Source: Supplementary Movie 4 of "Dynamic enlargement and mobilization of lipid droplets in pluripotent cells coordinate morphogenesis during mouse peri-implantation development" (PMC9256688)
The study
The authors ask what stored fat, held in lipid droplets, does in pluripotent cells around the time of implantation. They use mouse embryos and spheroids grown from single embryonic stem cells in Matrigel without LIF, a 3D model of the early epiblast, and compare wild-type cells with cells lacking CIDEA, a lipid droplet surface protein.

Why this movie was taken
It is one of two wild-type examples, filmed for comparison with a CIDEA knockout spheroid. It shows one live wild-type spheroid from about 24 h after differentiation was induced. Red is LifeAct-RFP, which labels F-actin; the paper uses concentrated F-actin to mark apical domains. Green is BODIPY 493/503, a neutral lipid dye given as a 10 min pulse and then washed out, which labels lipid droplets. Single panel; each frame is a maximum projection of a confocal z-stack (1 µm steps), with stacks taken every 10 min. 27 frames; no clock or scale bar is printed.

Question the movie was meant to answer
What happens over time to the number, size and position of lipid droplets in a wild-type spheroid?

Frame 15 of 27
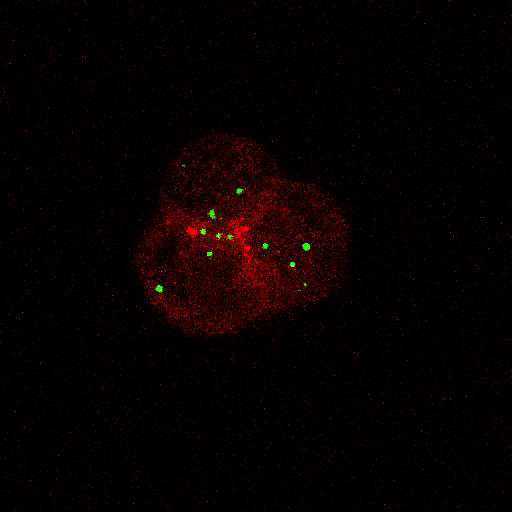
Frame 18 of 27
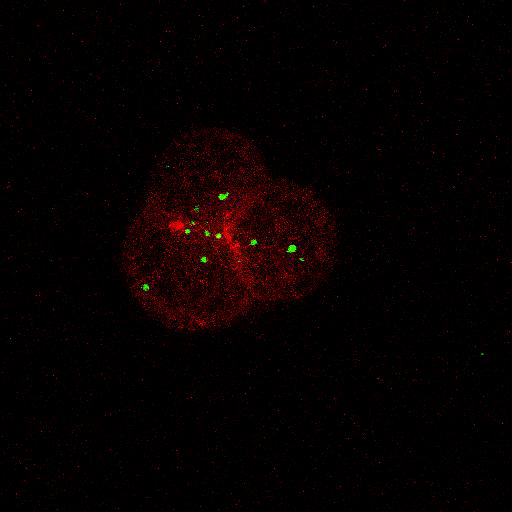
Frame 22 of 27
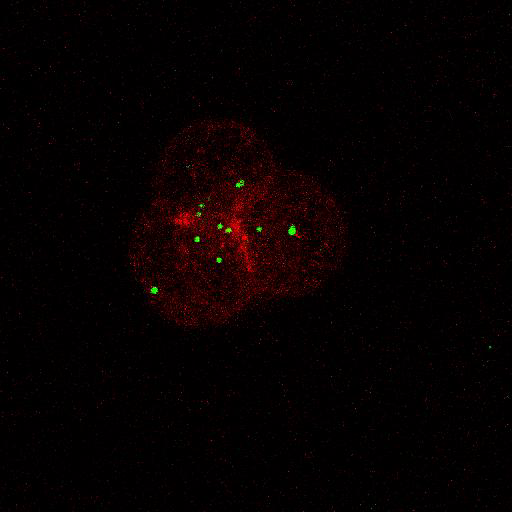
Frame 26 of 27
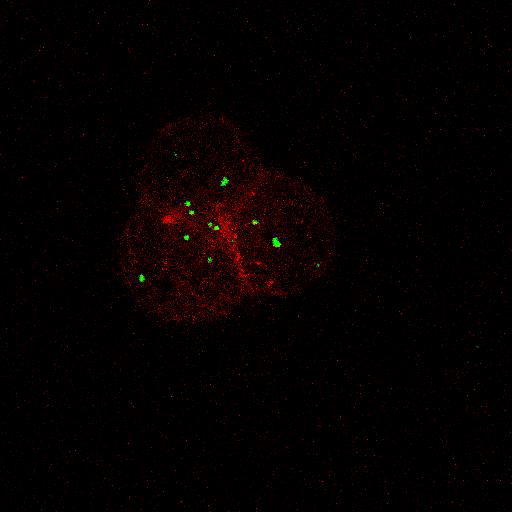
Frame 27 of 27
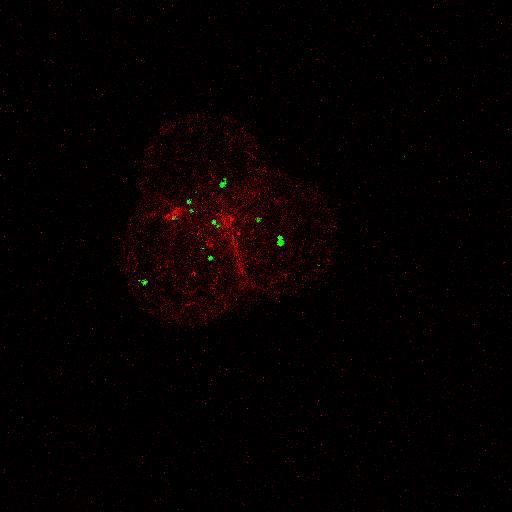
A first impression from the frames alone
A second compact F-actin focus forms away from the shared apex and stays at nearly constant distance from it. Seen: LifeAct along this boundary is a diffuse arm up to about frame 13, condenses in frames 14-16 and persists to frame 27. It does this while overall LifeAct is dimming, so bleaching cannot create it. Its spacing from the original focus changes little, so the foci neither converge nor slide together over about 2 h. Known: epiblast-like spheroids usually build one shared apical initiation site, and F-actin also concentrates at midbodies and contracting junctions. Inference: this could be a second apical site, a multicellular vertex with a cell hidden in depth, a midbody-associated patch or a local actomyosin cluster. Its persistence argues against a passing actin flash.

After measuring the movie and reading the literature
A second actin spot appears beside the first
In one of two filmed normal mouse stem-cell balls, a compact actin-rich spot about 1.4 micrometres wide appears where cells meet, about 6 micrometres from the original central actin patch, and stays to the end of the film, but nothing in the film tests whether it is a second would-be lumen site.

The tests that would say what this spot is (z-stacks, PODXL or PARD3, myosin, phalloidin, nuclei, midbody) cannot be run here. What follows is a confirmed sighting with an untested cause, in 1 of 2 wild-type spheroid movies.

A mouse stem-cell spheroid about to make its first lumen gathers F-actin at a shared apex. In this movie a second compact LifeAct spot appears. Until frame 13 the boundary between upper and lower-left cells is a diffuse actin arm. In frames 14-16 a spot about 1.4 um wide condenses, raw intensity rising from 117 to 200 while the spheroid dims. A tracker follows it in frames 14-27. Its contrast is not unusual, since bright specks reach contrast 2 somewhere in 26 of 27 frames; its staying in place is, being the highest-contrast interior spot in 12 of the last 13 frames. It stays about 6 um from the original focus, drifting outward from 47 to 56-58 px, and does not merge.

It is not bleaching, bleed-through or a repeated frame. A stage or focus jump precedes it by 4-5 frames. Droplets show no large rotation or rearrangement at onset, but a local move in depth is not excluded.

The time base needs correcting. Fig. 4a's '24 min' panel matches frame 18 and its '68 min' panel frame 7. At 4 min per frame these would be 68 and 24 min: the panels appear swapped and the stated 10 min interval appears wrong. The spot is then seen for about 50 min, not 2 h. This is inference.

I favour a local actin patch at a multicellular contact as cells loosen. Outlines loosen, swell and dim in 3 of 3 spheroid movies, but a persistent compact focus follows in only 2, one of them the knockout, and in movie 4 most loosening comes after onset. The other wild-type shows only a broader temporary patch. A true second apical site is possible, as a minority of wild-type spheroids become multi-lumened, but no marker was imaged and droplets do not gather there.

The paper shows the spot in Fig. 4a without remark; passages read do not mention it. Scattered F-actin/PODXL foci in stem-cell aggregates are published, while LifeAct imaging found central lumens in 8 of 8 clusters. This is one real example of a known kind.

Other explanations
1. Second apical initiation site, about 22%. For: persistent, at a cell contact, ~6 um from the main focus; a minority of the paper's fixed wild-type or control spheroids are multi-lumened at 72 h (by eye about 15% in Fig. 3e and 25-30% in Fig. 5b,h); scattered F-actin/PODXL foci published in mESC aggregates. Against: no apical marker; droplets do not gather there (1-4 within 25 px of the position before onset, 0-3 after; F1 1-5 then 1-3), numbers too small to weigh much; a similar focus in the knockout shows it is not a specific sign of normal apical patterning.
2. Midbody or post-abscission patch, about 13%. For: size near 1.4 um, interior contact. Against: no mitotic rounding or furrow in visible cells beforehand; a hidden cell could have divided.
3. Pre-existing structure brought into view by refocus or rotation, about 12%. For: jump at frames 10-11; projections only. Against: jump is 4-5 frames early; no large in-plane rotation, scale change or extra droplet rearrangement across the onset. A local out-of-plane move is not excluded.
4. LifeAct aggregate, cell fragment or photodamage clump, about 13%. For: steady dimming, similar bright clumps in the knockout, high-contrast specks common in all movies. Against: forms on an actin arm, stays at a contact for 13-14 frames.

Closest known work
Nearest: PMC8185375 (opened): mESC aggregates in Matrigel without naive factors; medium and large ones show scattered F-actin/PODXL foci at 24 h and later multiple lumens, small ones a single site. Same: extra F-actin foci at about 24 h in this model. Differs: apical marker shown, larger multi-layered aggregates. Left as new: only the filmed birth of one extra actin focus in one few-cell wild-type spheroid.
PMC9753465 (opened): LifeAct-mRuby mESC live imaging; 8/8 wild-type clusters made a central lumen; PAR-6B puncta go to abscission plane or cell contacts. Speaks against a second site being usual.
PMC3991392 (opened): aPKC with F-actin at the rosette centre at 24 h.
PMC4976216 (opened): MDCK; actin at the midbody-linked initiation site; ectopic actin foci and multiple lumens on perturbation. Other cell type.
PMC9256688 (source, opened): multi-lumen foci in knockout, minority in wild-type, fixed.

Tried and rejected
Bleaching or rescaling as cause: rejected, raw core intensity rises while the mean falls. Green bleed-through: rejected, low green in most frames. Repeated frames: none in three movies. Stage jump as direct cause: unlikely, 4-5 frames early. Whole-spheroid in-plane rotation at onset: not seen. Contrast alone as proof: rejected, equal contrast occurs elsewhere in 26 of 27 frames; persistence in place is the evidence. Droplet gathering at the focus: not seen, numbers too small. Automatic local tracking of F1 wandered, so curated peaks were used. Stated 10 min interval: contradicted by Fig. 4a labels.

